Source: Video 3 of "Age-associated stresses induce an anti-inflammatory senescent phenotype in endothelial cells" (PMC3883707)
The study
The authors expose cultured human endothelial cells to stresses associated with ageing (oxidative stress, altered flow, hypoxia) and examine, cell by cell, the senescent cells and their response to the inflammatory signal TNFα.

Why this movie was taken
It tests neutrophil interaction under flow rather than in a static assay. Human umbilical vein endothelial cells (HUVECs) were treated with 0.2 mM hydrogen peroxide, then after 3 days with 5 ng/ml TNFα for 5 h. Purified human neutrophils (1 million per ml) were perfused over them in a parallel flow chamber; the methods give 4 dyn/cm² during filming, after stepwise increases from 0.25. Single panel, phase contrast, no fluorescent marker. The red line outlines a senescent endothelial cell. About 1 frame per second for about 2 min, clock at lower left. Scale bar 20 µm. Flow direction is not stated.

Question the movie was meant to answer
How do neutrophils behave on the outlined cell, compared with the surrounding endothelial cells, under flow?

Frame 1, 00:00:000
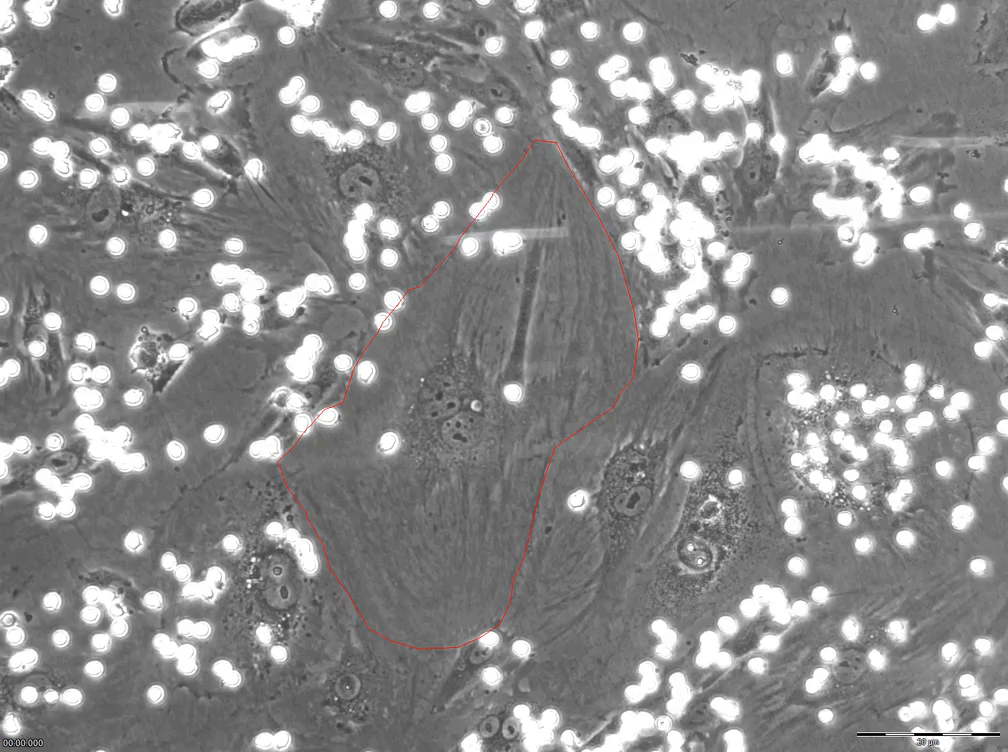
The system is an inflamed vessel lining rebuilt in a flow chamber: a HUVEC monolayer with human neutrophils perfused over it. In endothelium generally, TNFα induces E-selectin, ICAM-1 and VCAM-1 and promotes chemokine production. Selectins catch neutrophils and let them roll; chemokine signals then activate β2 integrins, which grip ICAM-1 and stop them against the shear. The experiment asks whether a peroxide-induced senescent cell still supports these steps.

The outlined cell is strikingly large and flat, with prominent parallel fibres, probably actin stress fibres, and granular cytoplasm around what look like two nuclei. This fits senescence, though shape alone does not prove it.

Neutrophils, round and phase-bright, already crowd much of the monolayer, so capture occurred before filming began. The outlined cell carries only a handful, mostly toward one margin, leaving most of its surface bare. Its neighbours vary: some are densely covered, others have bare areas, and one spread, granular cell is studded with neutrophils, so size and spreading alone probably do not set binding.

Faint horizontal streaks are probably free neutrophils blurred during exposure, suggesting the flow axis but not its direction. One frame cannot separate rolling from firm arrest, or poor capture from earlier detachment.

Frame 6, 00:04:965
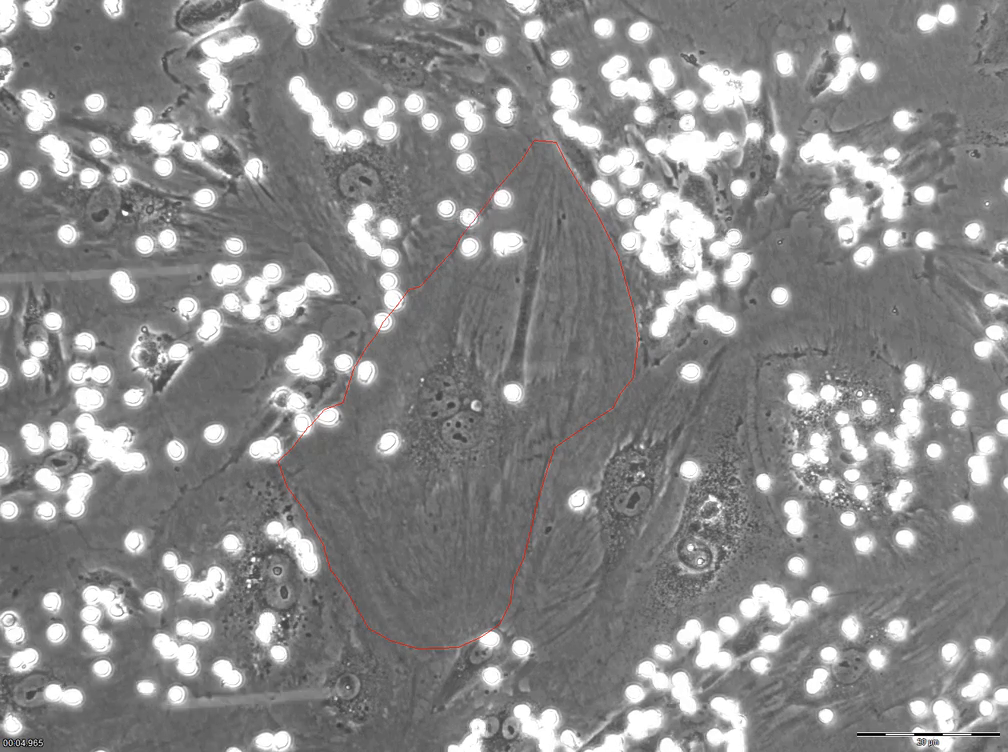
The lining is holding two populations of neutrophils at once: some roll while many others stay arrested. On the neighbouring endothelium, individual neutrophils creep steadily in one direction, by about one to one and a half cell diameters in 5 s, or roughly a quarter of a diameter per second. Diameters are the safer unit, because the scale bar would make these neutrophils implausibly small (about 3 µm). The drift reveals the flow direction. One neutrophil catches up with a stationary one. Such slow travel probably reflects selectin bonds forming at the front and breaking at the rear, while β2 integrins probably anchor the immobile cells.

On the outlined cell, the few neutrophils on its interior do not move, so its surface can support firm adhesion. Most of its neutrophils sit near its upstream margin, where some shift slightly along the flow, perhaps arriving from the neighbour by rolling. Faster, free neutrophils streak over it without stopping, and its bare interior gains none. Streaks also cross other cells, and the height of these neutrophils is unknown, so this interval does not yet show that capture there is impaired.

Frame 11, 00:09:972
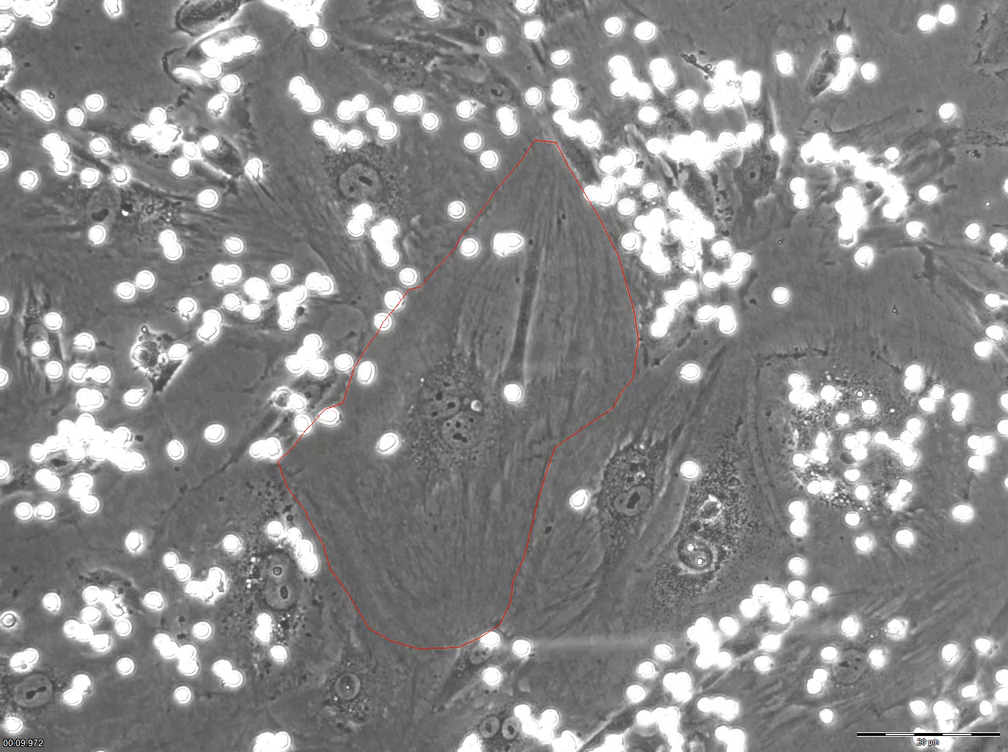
The outlined cell lets two neutrophils roll in from its upstream rim near the narrow tip, then fails to keep either. One sits just inside the margin almost motionless for about three seconds, then speeds up on the interior: half a diameter in one second, nearly a whole one in the next. About a second later a neutrophil sits at the downstream border, three diameters further on and level with it, touching the crowd on the next cell, and is probably the same one. Its selectin tethers probably became sparser or shorter-lived as it moved inward. The second crosses the margin at up to one diameter per second and is then gone.

The few neutrophils already on the interior, including the pair, stay put, so firm arrest there is possible but rare. Supply is not absent either, as another rolls up to the margin from the upstream neighbour. Upstream, one neutrophil rolls about 1.5 diameters, another stops against a stationary cell, and a doublet turns as it advances, as expected of cells tethered by short-lived bonds.

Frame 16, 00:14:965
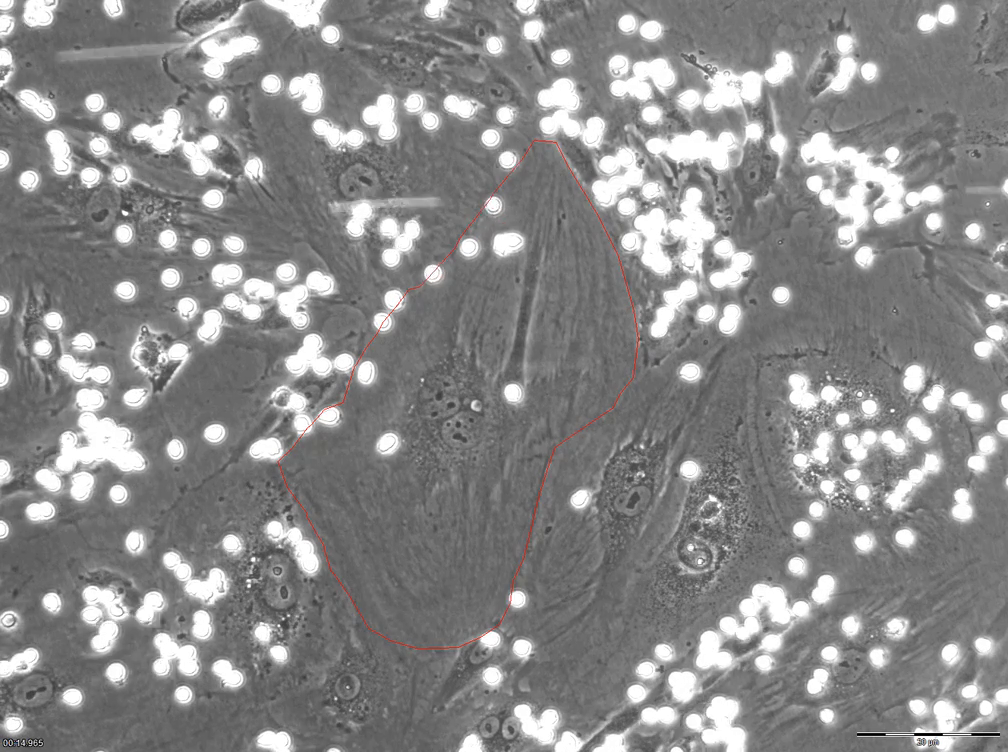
Neutrophils are now rolling from the upstream neighbour onto the outlined cell, so its border does not stop them. The one approaching last time has travelled about two diameters and now sits just inside the margin, near the narrow tip. A second has moved a little over one diameter and straddles the border. Rolling there probably means the cell's rim still offers enough selectin to hold a tether. Whether these neutrophils cross, stop or are lost will be more telling than their arrival.

The pair and the other neutrophils on the interior are still arrested, and most of that surface remains bare. A new neutrophil appears at the downstream border within about a second, too fast for its route to be seen; it may have been caught from the flow by the next cell.

On the upstream endothelium, one member of a touching pair rolls away while its partner stays. Neutrophils sharing nearly the same patch of endothelium can therefore differ in adhesion, probably through local bonds or their own integrin activation.

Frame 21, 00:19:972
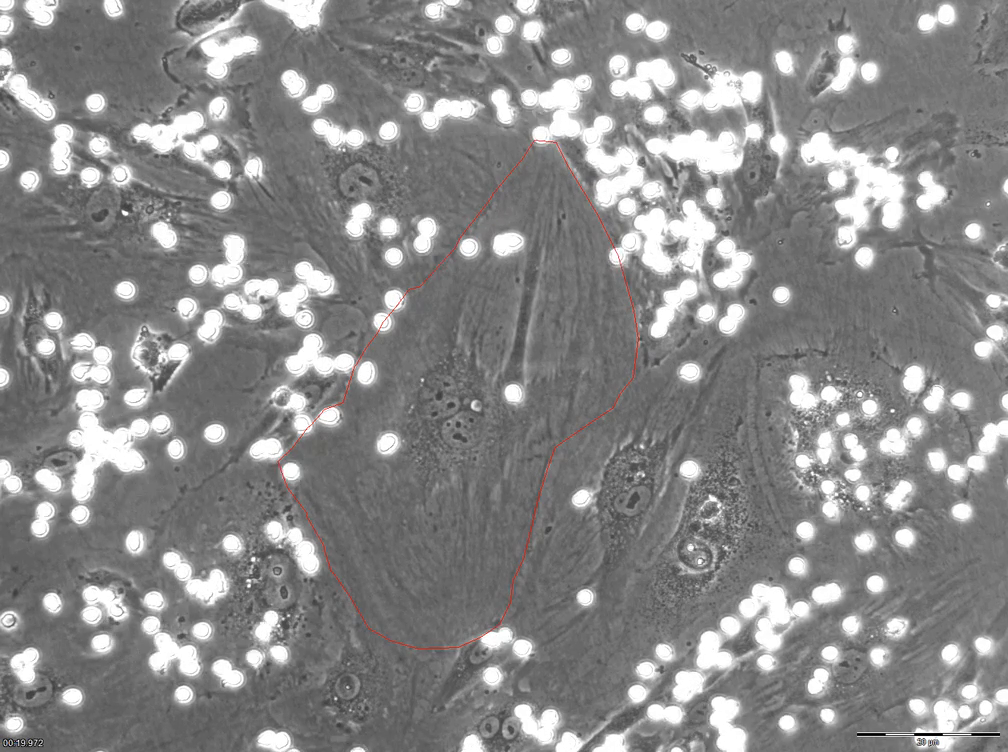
Neutrophils can reach the outlined cell and move across it, but the new arrivals do not settle there. Both neutrophils that had rolled onto its upstream rim near the narrow tip leave. One is gone between two frames. The other, which had straddled the border, creeps almost one diameter inside the margin, then probably reappears on the bare interior beyond the arrested pair a second later, four to five diameters on, and at the downstream margin the next second, nearly four diameters further. This jump from creeping to skipping suggests short-lived tethers on the interior. It shows that interior contact is possible, but not why arrest fails.

Upstream, a neutrophil stays put beside a cluster for about a second, then breaks free and rolls roughly eight diameters in uneven steps to the outlined cell's upstream corner. Uneven steps suit selectin bonds that break and re-form.

The neutrophil that appeared at the downstream border last time has rolled about three diameters over the neighbour, so it was not firmly arrested. The long-standing interior neutrophils, including the pair, hold, probably by integrins.

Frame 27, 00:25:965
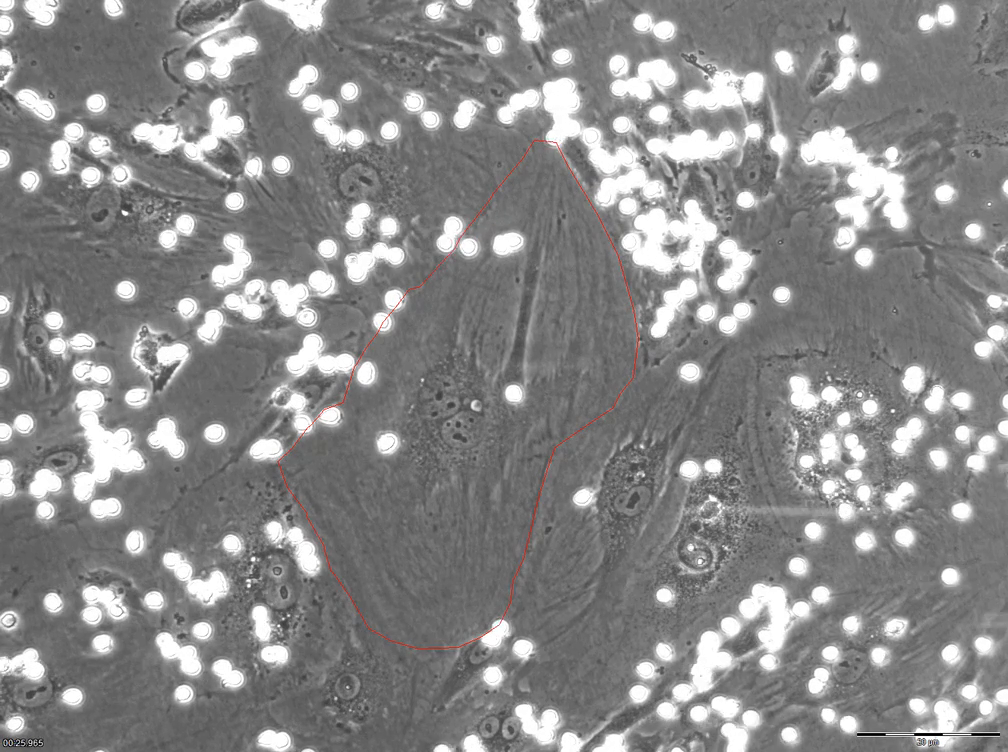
The outlined cell again loses neutrophils at its edge, while its neighbours keep those they receive. The neutrophil that had just rolled to the upstream corner is gone within about a second and is not seen on the interior afterwards. It was probably released, or skipped across too fast to follow. The one that had skipped across to the downstream margin now changes pace: it takes about three seconds to creep one diameter over the border and merges with the crowd on the next cell. Collision with that crowd may slow it as well as stickier endothelium. The interior gains no lasting neutrophil, yet the pair and the other long-standing cells hold, so the sparse arrested population is stable.

On the sparsely covered downstream neighbour, a neutrophil stays in view for all six seconds and rolls about four diameters, so even a fairly bare cell can sustain rolling, probably through selectins. Another neutrophil appears there beside an arrested one in the last second, by an unseen route.

A doublet rolls just over one diameter to the outlined cell's upstream border, next to a stationary neutrophil, and offers another test of crossing.

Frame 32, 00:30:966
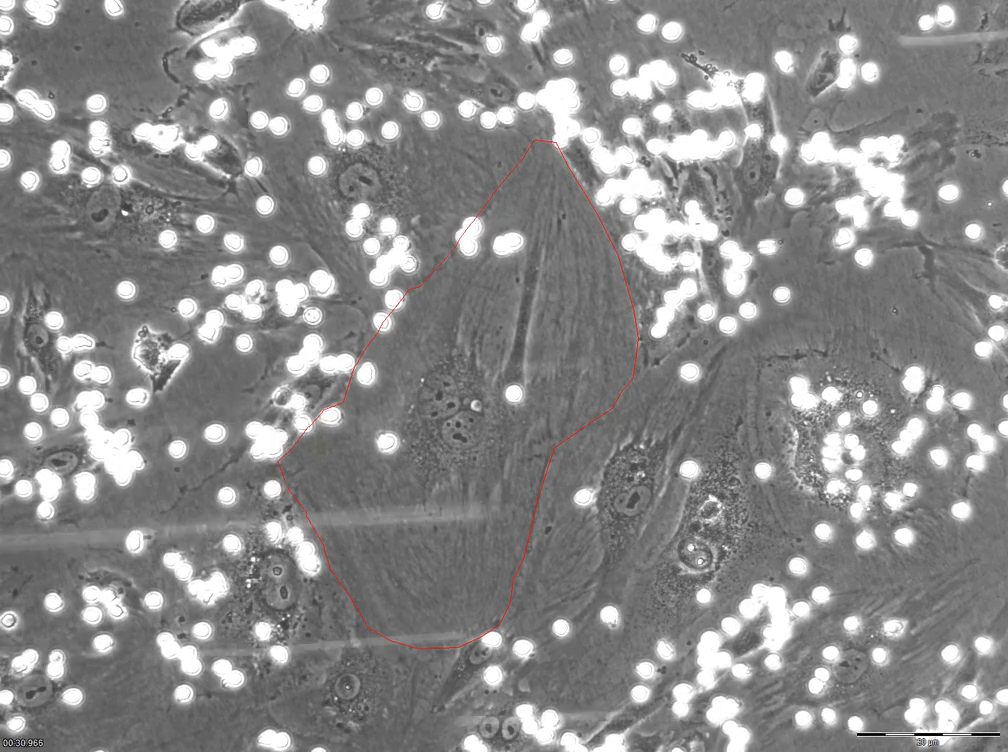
Neutrophils keep rolling to the outlined cell's upstream border and slow or collect there, while its interior gains none. The doublet at that border has shifted less than one diameter and now sits over it against the stationary neutrophil, so it has not crossed. Nearby, two neutrophils roll at about one diameter per second, and the leader reaches the rim.

A three-cell cluster upstream holds for several seconds, then breaks up. One cell remains close by, and the group at the outlined cell's corner grows, probably by catching the others. The contacts already there may help stop them, so this pile-up need not reflect the endothelium alone.

The pair and the other interior neutrophils stay arrested. At the downstream margin a neutrophil leaves and apparently rolls about three diameters over the neighbour, so tethering continues beyond. Two free neutrophils streak across the bare lower part; their broad, faint trails suggest they travel above the surface, so they are weak evidence of failed capture.

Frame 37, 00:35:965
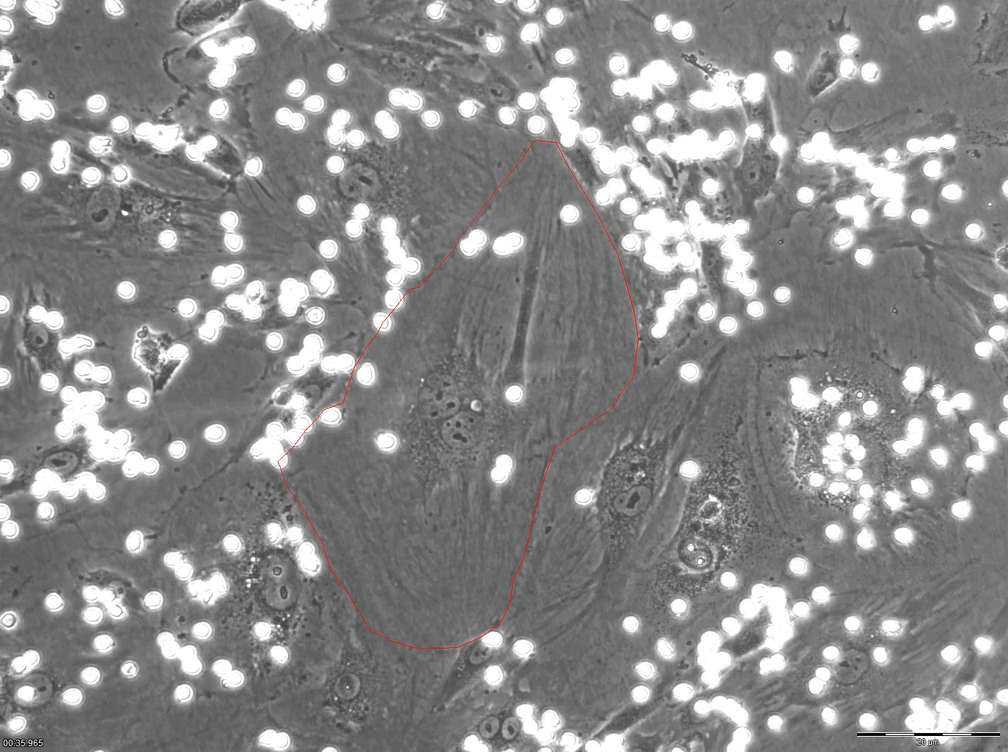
Neutrophils now cross onto the outlined cell's interior, but they travel faster there than typical rollers upstream. At its upstream border, one neutrophil apparently catches up with another. The resulting doublet creeps to the edge, then advances roughly four diameters across the interior in one second and over six in the next, remaining sharply defined and so probably close to the surface. On the upstream endothelium, a neutrophil rolls steadily but covers only about two diameters in all five seconds. The contrast suggests sparse or short-lived tethers on the outlined cell, probably too few selectin bonds to slow neutrophils enough for integrins to grip. A doublet also feels more drag, however, and one upstream neutrophil hopped just as far earlier.

One neutrophil from the border group edges inward, then probably skips nearly four diameters past the arrested pair, while two stay at the rim. The pair and other long-standing interior neutrophils hold, so rare arrest persists beside these fast passages. Neither new visitor has yet been shown to stop.

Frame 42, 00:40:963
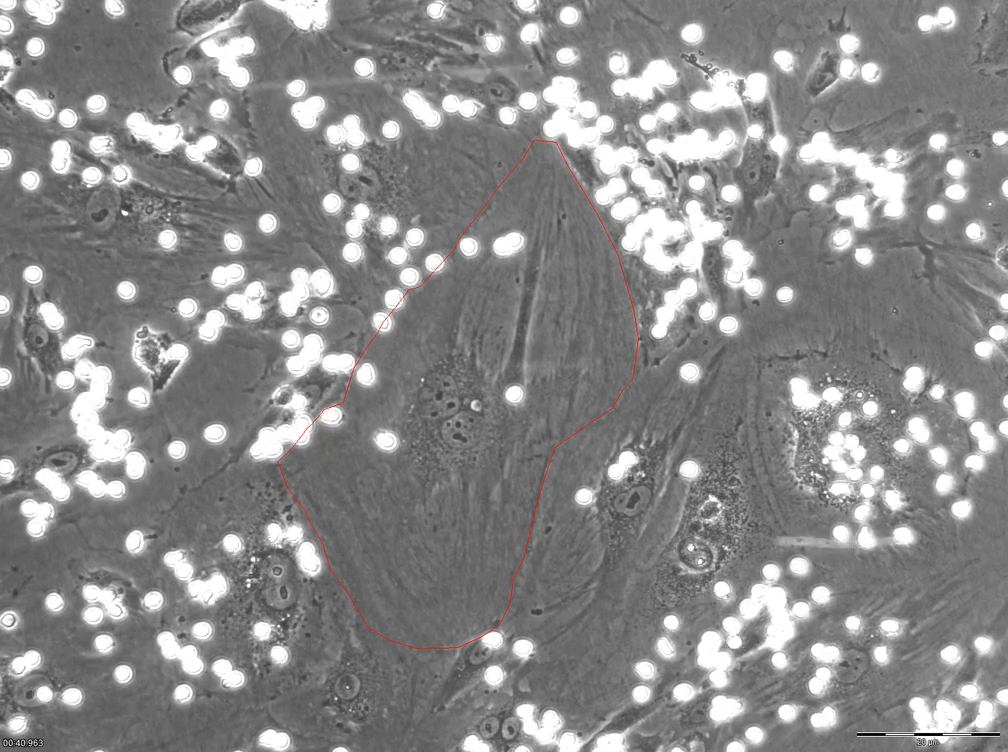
Every recent visitor leaves the outlined cell while its long-standing neutrophils stay arrested, so transient contact there rarely matures into firm adhesion. The neutrophil that skipped past the pair is probably the one that appears a second later just over the downstream border, where it joins the crowd on the next cell and stays. Another appears against the arrested neutrophil upstream of the nuclei and is lost just as quickly. One from the rim rolls to the pair and stays against it for about two seconds, then is gone as a faint trail leads downstream and the neighbour's crowd gains a member. Contact with arrested neutrophils may slow visitors, but did not retain these.

The doublet slows to about two diameters per second or a little less as it nears and crosses the downstream border, then drops over two seconds to little more than half a diameter per second on the neighbour. The neighbour probably offers denser selectin bonds, but the slowing began on the outlined cell, so my previous speed contrast was too simple: tethering there varies from place to place or moment to moment.

Upstream, a neutrophil creeps about one diameter in five seconds to the rim, so slow rolling continues there.

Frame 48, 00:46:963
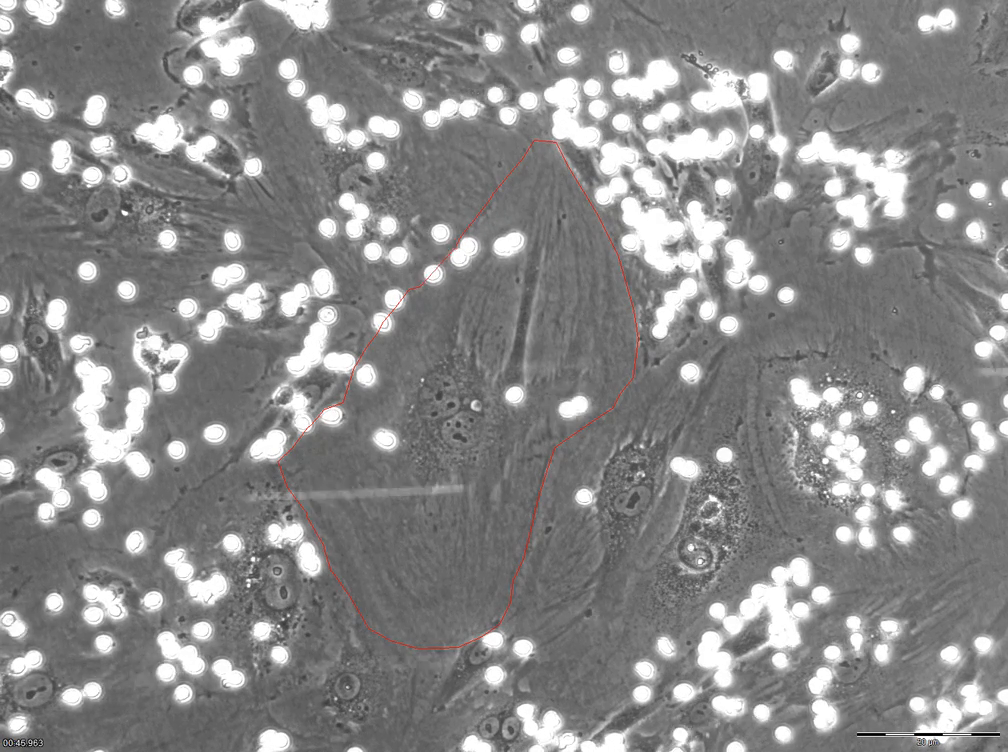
Another pair of touching neutrophils crosses the outlined cell without arresting, probably because its surface tethers them too weakly or briefly. The pair appears just inside the upstream margin beside the corner group, probably released from it. What is probably the same pair then covers about eight diameters in one second, and about four in the next, ending near the downstream border. The earlier doublet also slowed in that region, so tethering may be stronger there, but two passages are few.

That earlier doublet comes apart on the downstream neighbour. Its leader rolls about five diameters in six seconds, while the follower covers three and is delayed against a stationary neutrophil. Both stay below about one diameter per second, supporting denser bonds on that cell, and their separation shows that neutrophils on the same surface differ in their tethers.

At the upstream rim, several neutrophils creep about one diameter, and one joins a stationary neutrophil, so the edge still supports slow rolling. The long-standing interior neutrophils, including the pair, hold.

Farther upstream, a packed cluster opens as some members shift downstream, so neutrophils also exchange neighbours on densely covered endothelium rather than all being fixed there.

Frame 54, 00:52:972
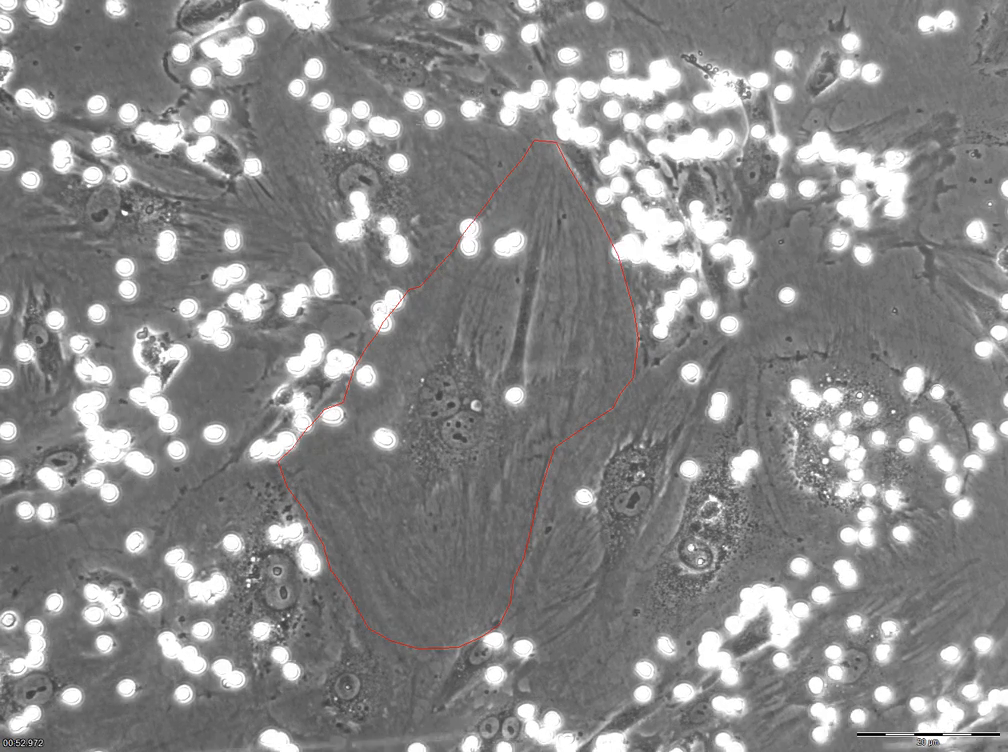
The outlined cell again passes neutrophils on without keeping them, and its downstream neighbours slow the same neutrophils down. Two leave the upstream rim near the narrow tip, one after the other. Each appears just beyond the arrested pair a second later, having covered about 3.5 to five diameters, and is near the downstream border a second after that. There each slows to about one diameter per second and joins the crowd on the next cell. The crowd may stop them by collision as well as by denser endothelial adhesion molecules. A third neutrophil appears briefly on the bare interior near the middle of the upstream rim and is gone a second later.

The travelling pair covers nearly four diameters in the second that carries it over the downstream border, then creeps less than one diameter per second over the sparsely covered neighbour, where collision explains less. This is a sharp change of pace across the border.

The long-standing interior neutrophils hold. Upstream, a string peels off the packed cluster and shifts only about one diameter in six seconds, so several neutrophils can move as a slowly rolling group.

